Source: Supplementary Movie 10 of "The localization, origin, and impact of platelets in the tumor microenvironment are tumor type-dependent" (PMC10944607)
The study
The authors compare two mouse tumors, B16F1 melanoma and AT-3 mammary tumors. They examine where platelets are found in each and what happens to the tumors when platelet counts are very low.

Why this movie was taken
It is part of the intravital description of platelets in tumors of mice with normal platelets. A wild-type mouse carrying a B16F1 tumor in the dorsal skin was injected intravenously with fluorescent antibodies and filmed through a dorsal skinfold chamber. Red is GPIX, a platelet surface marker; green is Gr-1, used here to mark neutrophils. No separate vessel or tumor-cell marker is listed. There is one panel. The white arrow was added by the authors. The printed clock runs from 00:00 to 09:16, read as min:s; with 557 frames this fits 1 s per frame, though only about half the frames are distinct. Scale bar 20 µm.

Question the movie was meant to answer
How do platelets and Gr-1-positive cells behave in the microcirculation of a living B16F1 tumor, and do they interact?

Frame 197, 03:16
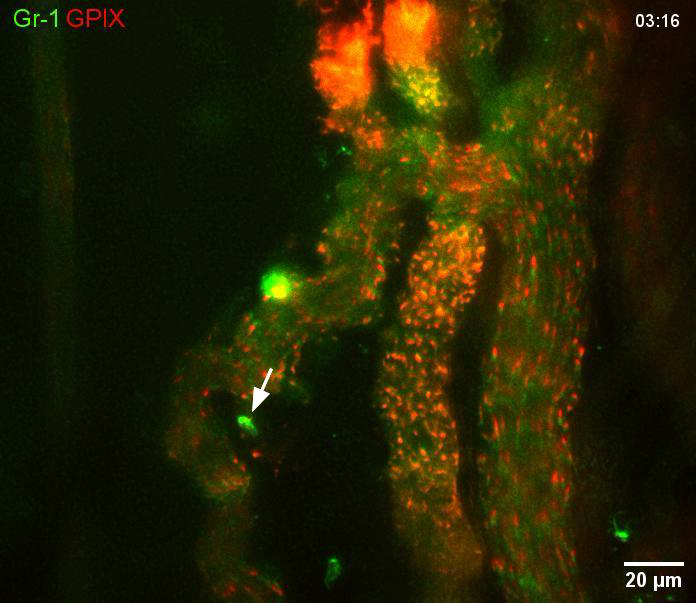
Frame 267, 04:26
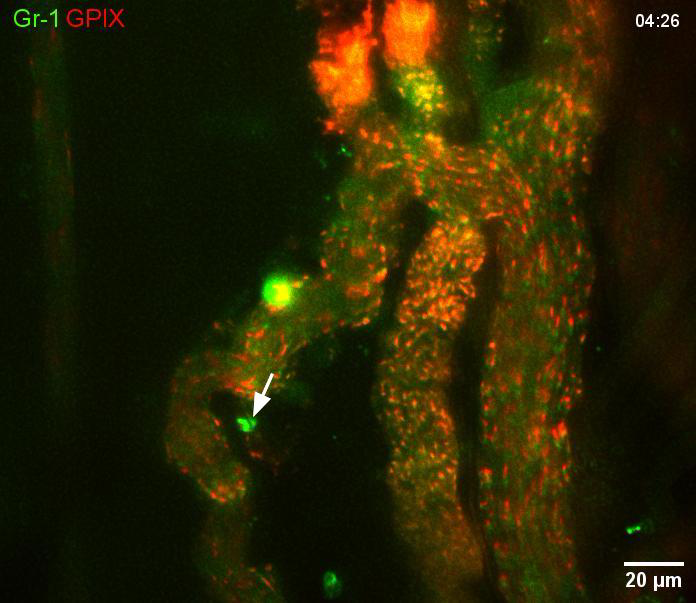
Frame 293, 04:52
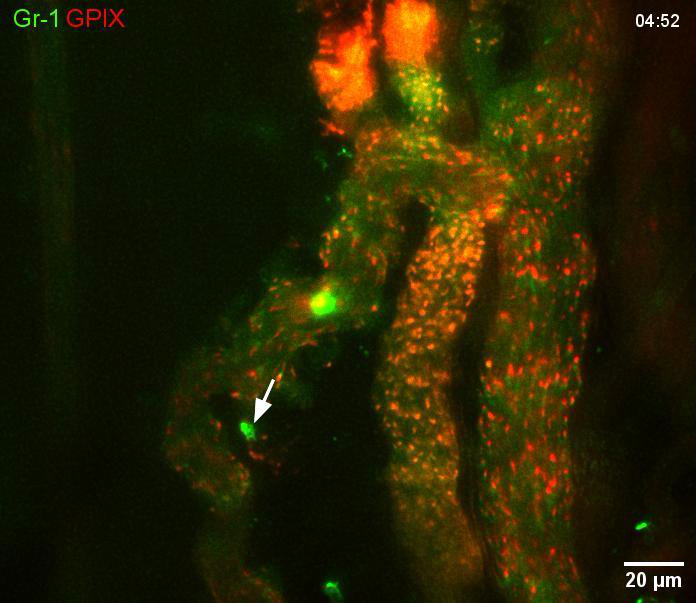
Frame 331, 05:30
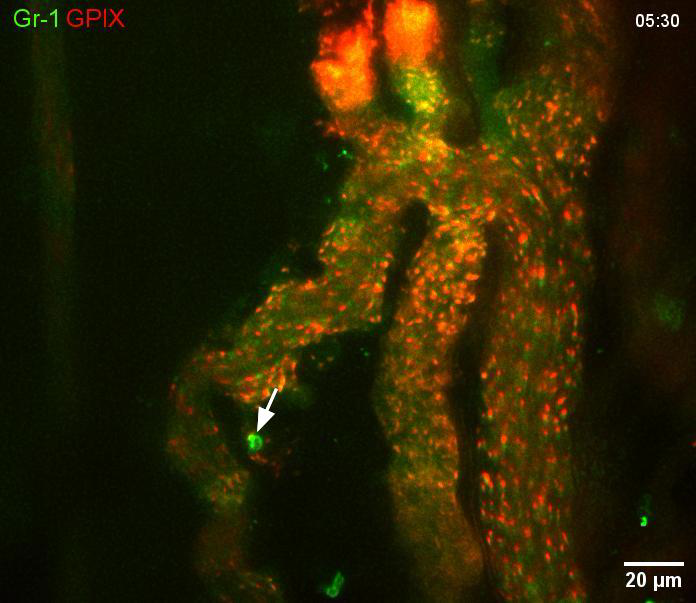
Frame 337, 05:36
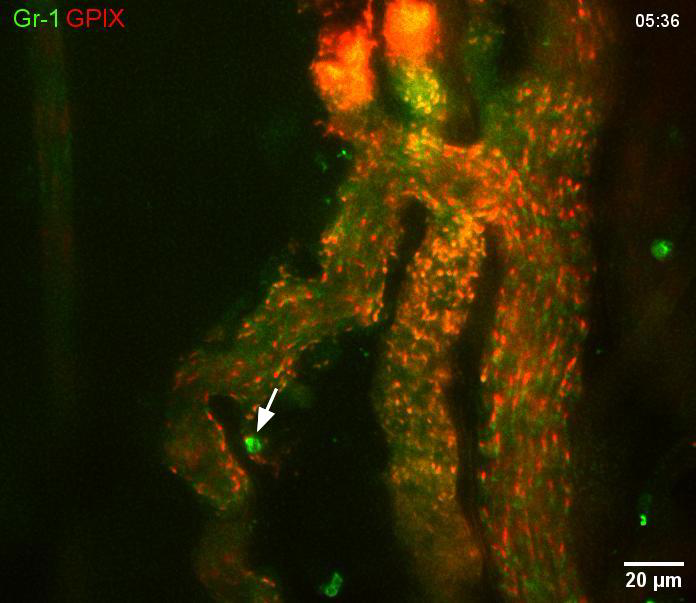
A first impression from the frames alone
GPIX specks lie near the arrowed cell before it carries a patch, and a file of GPIX spots later marks its way. Seen: small GPIX specks sit just beside the arrowed body, outside the filled channels, before and during 03:10–05:49, ahead of its later path. A GPIX patch is on the cell from 05:12 and moves and turns with its rear pole. By 08:12–09:16 a curved file of GPIX spots runs from the side branch toward the cell, and one spot stays behind as the patch weakens. Inference: the cell may pick up platelet material already in the tissue and drop some again, rather than bringing a platelet out of the vessel. A fine capillary holding platelets beside the track is the main rival explanation. Established: neutrophil PSGL-1 gathers at the uropod and can bind platelet P-selectin, so rear carriage is plausible.

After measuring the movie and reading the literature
Platelets follow a neutrophil down a narrow track
In one living mouse melanoma, at least one platelet speck lying ahead of a slow neutrophil had come from the neighbouring blood vessel and slipped past the cell, and a later file of platelets entered behind it, though whether this narrow track is a tiny vessel or tissue was not tested.

The test that would decide this finding, a vessel-wall or plasma label with depth, cannot be run on this movie. What follows concerns one neutrophil in one movie.

The first reader saw platelet-marker specks ahead of the cell, a rear patch from 05:12, a later file on its way and one spot left behind. All four are there. The proposed source, platelet material already lying in tissue, is only partly supported.

I corrected drift with a fixed dot and made a kymograph along the cell's path. A faint GPIX web lies ahead of the cell from the start and its origin is unknown. The bright front speck could be traced, one of at least three. GPIX arrives from the side branch, overlaps the neutrophil, emerges ahead of it and docks about 17 µm along the track at f106, moving about 0.4 µm/s. A second apparent passage failed ridge-following and is not counted.

The lasting rear patch rises within about five frames from f312. The front specks are then 7.4 µm away and do not dim, so they are unlikely to be its source. Red lies just behind the cell beforehand. Neither of two other Gr-1-positive bodies carries such red. The arrowed cell had weaker red earlier, so this was not its first contact.

The reader's idea gains some support later: at f394-403 one front speck moves about 1.7 µm rearward along the cell and joins the patch. Total red did not rise with it, but the arrow hides part of the area. The spot left behind can be followed, with gaps, at almost the position of another front speck from f376 onward. It is more likely a stuck platelet that the cell crawled over than cargo it dropped.

The final file starts at the branch edge at about f485 and advances toward the cell, already far ahead. It enters from the vessel and is not a trail shed by the cell.

The simplest reading is a narrow conduit opening from the side branch, probably a blind sprout. Movie 4 shows platelets in a PECAM-1-lined sprout in the other tumor, and the authors describe what appears to be this complex as adhering to vessels. Against this, green background does not outline a lumen and imaging is wide-field. Leakage through the neutrophil's exit gap, known in cornea (PMC8329926), remains possible.

Neutrophil uptake of adherent platelets is known (PMC4859536). Cause, adhesion molecules and compartment are untested, and the two other movies opened are too short for a repeat.

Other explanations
A. Platelets leak into tissue through the neutrophil's exit gap and follow its path, about 20%. For: no clear lumen haze; platelet extravasation with neutrophil help is known (PMC8329926). Against: steady single-file motion, passage ahead of the cell, authors saw no transmigration. Not excluded.
B. The cell picks up material already lying in tissue (first reader), about 12% as the main source. For: one front speck is drawn ~1.7 µm rearward and joins the patch; the web predates everything. Against: the lasting patch predates that contact by over 60 s with front specks unchanged; the one traced front speck came from the vessel side. Total red did not rise on merging but fell (about 18,000 at f355 to 10,600 at f410); the growing arrow mask makes this inconclusive.
C. Depth overlap or a focus change revealing a static capillary, about 8%. For: wide-field, drift, no valid focus index (mine was contaminated by the cell). Against: directional specks; the patch turns with the cell.
D. Bleed or compression: rejected, 0 of 2 other Gr-1-positive bodies shows it.
E. Left-behind spot, shed by the cell or a stuck speck overrun by it: near-continuous position within about 3 µm favours a stuck speck, about 65 to 35.

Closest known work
Nearest: PMC4859536 (opened): rolling neutrophils (~20%) 'take up' adherent platelets in inflamed cremaster venules. Same: neutrophil acquires adherent platelets in vivo. Different: larger venules, rolling cells, no narrow track. Left as new: in one B16F1 case, a platelet speck emerging ahead of a slow neutrophil and a file entering behind it.
PMC10944607 (source, passages opened): what appears to be the same cell, interaction stated, no dynamics.
PMC8329926 (opened): platelets and red cells extravasate with neutrophil help in abraded cornea; supports rival A; the passages read report fixed-tissue counts, no tracking.
PMC6255980 (opened): review; background only.
PMC2671458 (abstract only): flotillins interact with PSGL-1 and gather at the neutrophil uropod; makes rear carriage plausible.
PMC4280847 could not be opened and is not used.

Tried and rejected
Bleed-through or compression (0 of 2 control bodies). Drift alone (corrected). Duplicate frames: no exact repeats. Second candidate passage: ridge-following did not advance, so dropped. Late-file ridge output was cut off, so its speed is by eye. Second drift check: phase correlation was unreliable near the moving arrow and disagreed in some frames. Wall-gradient focus index contaminated by the cell. Red conservation at merging fell rather than rose, inconclusive because of the arrow mask. Transverse green profiles did not resolve a lumen. The arrow covers part of the track near the branch.

